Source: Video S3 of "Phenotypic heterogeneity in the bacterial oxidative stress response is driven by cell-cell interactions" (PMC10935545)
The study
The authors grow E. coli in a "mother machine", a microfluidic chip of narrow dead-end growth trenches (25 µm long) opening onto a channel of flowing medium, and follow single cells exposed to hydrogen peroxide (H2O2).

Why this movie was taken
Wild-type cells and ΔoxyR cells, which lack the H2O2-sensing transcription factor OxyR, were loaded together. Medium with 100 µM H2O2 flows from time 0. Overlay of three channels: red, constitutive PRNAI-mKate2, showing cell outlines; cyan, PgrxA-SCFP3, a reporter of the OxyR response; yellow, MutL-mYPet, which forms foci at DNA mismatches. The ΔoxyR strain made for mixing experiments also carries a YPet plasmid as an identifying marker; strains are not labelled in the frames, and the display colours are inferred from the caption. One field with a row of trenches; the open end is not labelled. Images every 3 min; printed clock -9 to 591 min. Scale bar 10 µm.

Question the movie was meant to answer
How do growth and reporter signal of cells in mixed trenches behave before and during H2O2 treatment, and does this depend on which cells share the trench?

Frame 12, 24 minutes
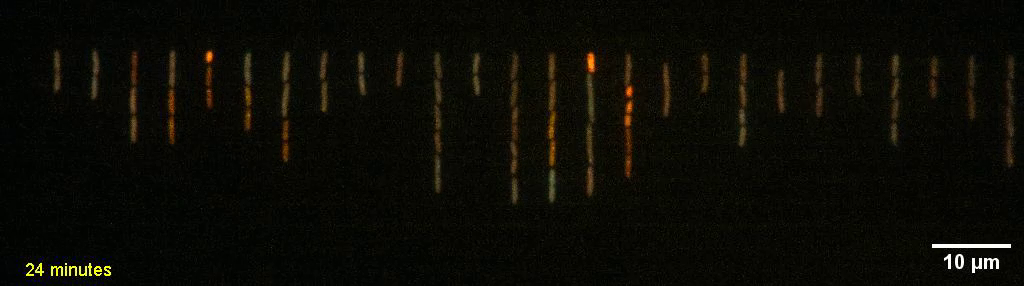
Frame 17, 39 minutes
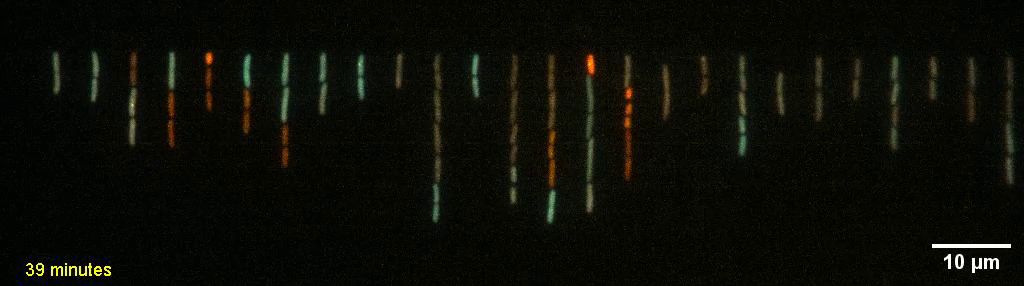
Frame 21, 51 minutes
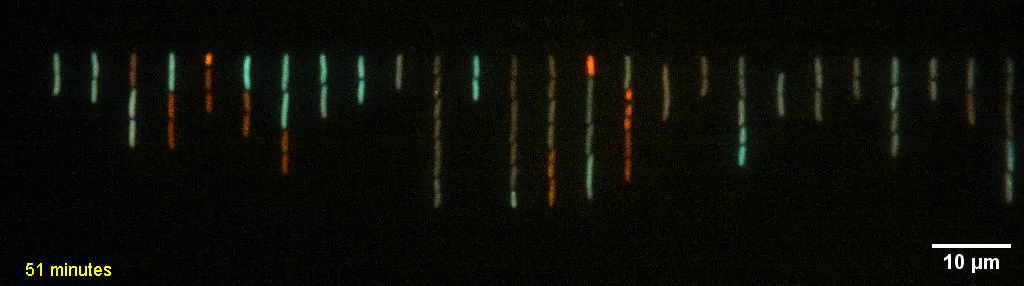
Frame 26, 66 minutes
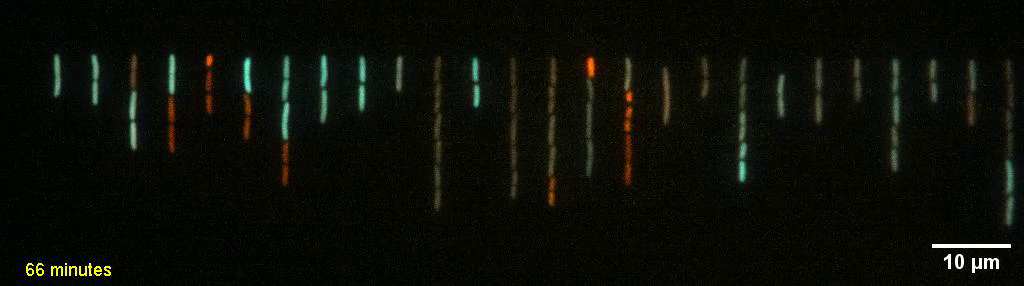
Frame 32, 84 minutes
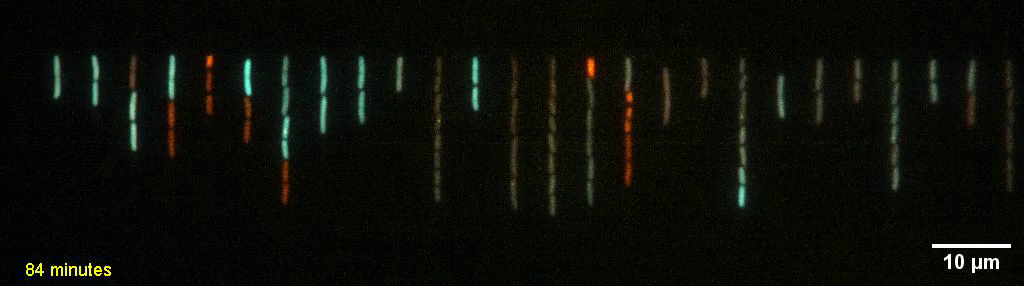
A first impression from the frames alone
All-or-none fate of near-equal short wild-type files. Seen: these files are all about 4-6 µm around 39-66 min and all become SCFP3-positive, yet file 9 regrows by about 84-99 min, file 12 by about 120-147 min, and files 1 and 2 stay arrested to 591 min. Inference: growth adds scavengers and lowers peroxide while arrest does not, so the system may be bistable, with small early differences in biomass or basal scavenging deciding the outcome. Known from the background: OxyR controls the response, but that does not say why equally induced groups split.

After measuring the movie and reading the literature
Similar short bacterial rows recover or stop forever
In one movie, very short rows of normal bacteria of nearly equal starting length either regrew under constant peroxide (3 of 13 short rows) or stopped for good (10 of 13), and starting length did not tell which; why is not tested.

What cannot be tested comes first: this movie has no scavenger, damage or viability signal, and no other supplied movie has comparable short files at 100 µM. The outcome below is seen; every cause is inference.

When peroxide reaches trenches holding only one or a few wild-type-like E. coli, 3 of 13 short files regrow and 10 of 13 stop until 591 min. Files 9 and 12 (4.6 and 4.8 µm at onset) fill their trenches; files 1 and 2 (4.3 and 5.4 µm) creep to 5.6 and 6.6 µm and stay. The longest of the four arrested. All four grew before treatment, and all induced the OxyR reporter far above ΔoxyR-like cells, so dormancy and strain mix-up are poor explanations for these four. Length fails elsewhere too: file 3, about 10 µm and mostly induced, arrests while files 19 and 23 of similar length regrow.

Was induction equal? Early, yes: at 9-24 min reporter slopes overlap (p = 0.19), and recovering file 8 lags arrested files 1 and 2 until 30 min. At 24-39 min all three recovering files exceed all ten arrested ones (p = 0.0035, uncorrected). Several windows were examined, and with only left-half files the comparison is three against three. Files 8 and 12 separate in growth only at about 63-72 min, but file 9 already grew faster at 18-27 min, so reporter speed does not precede growth in every case.

My favoured reading is a race between damage and protein synthesis, lost by most unshielded cells; reporter production in files 1 and 2 ceases by about 102-120 min, and translation limits recovery in bulk cultures. Reporter speed could equally be a symptom. Growth-linked bistability remains possible: 6 of 6 long, almost purely induced files other than file 3 regrew. Two outcomes do not prove two stable states, and chance damage near a survival limit looks the same.

The basic split is known. The same laboratory reported irreversible arrest beside recovery at 100 µM. The source paper plots a wide reporter spread at few barrier cells (Fig. 3B,E), low-loading traces (Fig. S3B), outer-cell elongation (Fig. S5A) and fate against barrier number at 500 µM (Fig. 5). What I did not find is fate at matched short length, or fate against reporter slope. This is a small new case of a known kind. The decisive step is to score fate against length and 24-39 min reporter slope in the deposited low-loading data.

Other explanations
1. Growth-linked bistability (first reader): about 0.2 as main cause. FOR: 6 of 6 long, almost wholly CFP-induced files (11, 13, 15, 19, 23, 26) regrow, and mixed 14, 4 and 7 also regrow; barrier cells lower H2O2. AGAINST: file 3, 10.3 µm and nearly all induced, arrests; 2 > 12 > 9 in length; 17 and 21 (6.6, 7.1 µm) arrest and 8 (6.5) recovers. No hysteresis or threshold test is possible. It could amplify a decision begun within cells.
2. Chance DNA or cell-cycle damage: about 0.2. Lagage et al. show arrest at several cell-cycle stages. MutL foci were not counted here; untested.
3. Local conditions or field position: about 0.1. Recoverers lie left of centre, and 7 of 10 arrested lie right. But 1, 2 and 10 are on the left, 10 between 9 and 11; rank p = 0.28. Not excluded.
4. Different strain: under 0.03 for files 1 and 2 (CFP at 60 min about 95-100 against 7-14 in ΔoxyR-like cells of files 4 and 7). Less certain for weak 17, 18, 21, 22, 25.
5. Dormant before treatment: rejected for 1 and 2; possible for 10 (0.39 /h).
6. Imaging artefact: rejected for the growth outcome; display scaling and illumination remain a concern for CFP slopes.

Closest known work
Nearest: PMC9827559 (Lagage et al. 2022; passages opened). Same laboratory and system, 100 µM: over 90% survive, and the adaptation lag brings irreversible cessation of elongation, lysis or filamentation, with example arrest traces (Fig. EV1). The recover-or-arrest split itself is therefore known. Left as new: outcome compared at matched short file length, and reporter speed at 24-39 min.
PMC10935545 (source, opened): fate depends on barrier number and priming at 500 µM; wide reporter spread at few barriers at 100 µM. Differs: no fate at matched length.
PMC6698664 (Zhu and Dai 2019; passages opened): translation elongation limits recovery from H2O2. Same mechanism as favoured; differs: bulk culture.
PMC7831100 (Frenkel et al. 2021; passages opened): inoculum effect as bistable growth. Differs: antimicrobials, bulk.
PMC5438251 (Goulev et al. 2017; abstract only): yeast H2O2 adaptation limited by transcriptional response time.

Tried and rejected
- Starting length, pre-growth, growth at 0-12 and 12-39 min, fold growth to 39 min, red level and position: none separates 3 from 9 files (p 0.10-0.86). Nine predictors tested; the 12-39 min slopes (p = 0.018) do not survive correction.
- Claim that faster induction comes well before the split in all recoverers: withdrawn.
- Claim that all long wild-type-like files regrow: withdrawn; file 3 does not, and 14 is mixed (27-58% ΔoxyR-like rows).
- Lengths near time 0 for 25 and 26 are unreliable (segmentation gaps); 26 reads 10.0 at -9 and 11.8 at 3 min. File 25 joined the tests only in a check.
- Production rates at 54-84 min overlap between groups. Length-scaled rates contain growth, so checks also use plain slopes.
- CFP flat field from mmc2 was too patchy.
- Strain by pre-treatment yellow was too weak; CFP was used, which is partly circular for weak files.
- MutL foci were not counted.
- Seven searches (29-31, 33-36) found no matched-length test; titles and abstracts only.

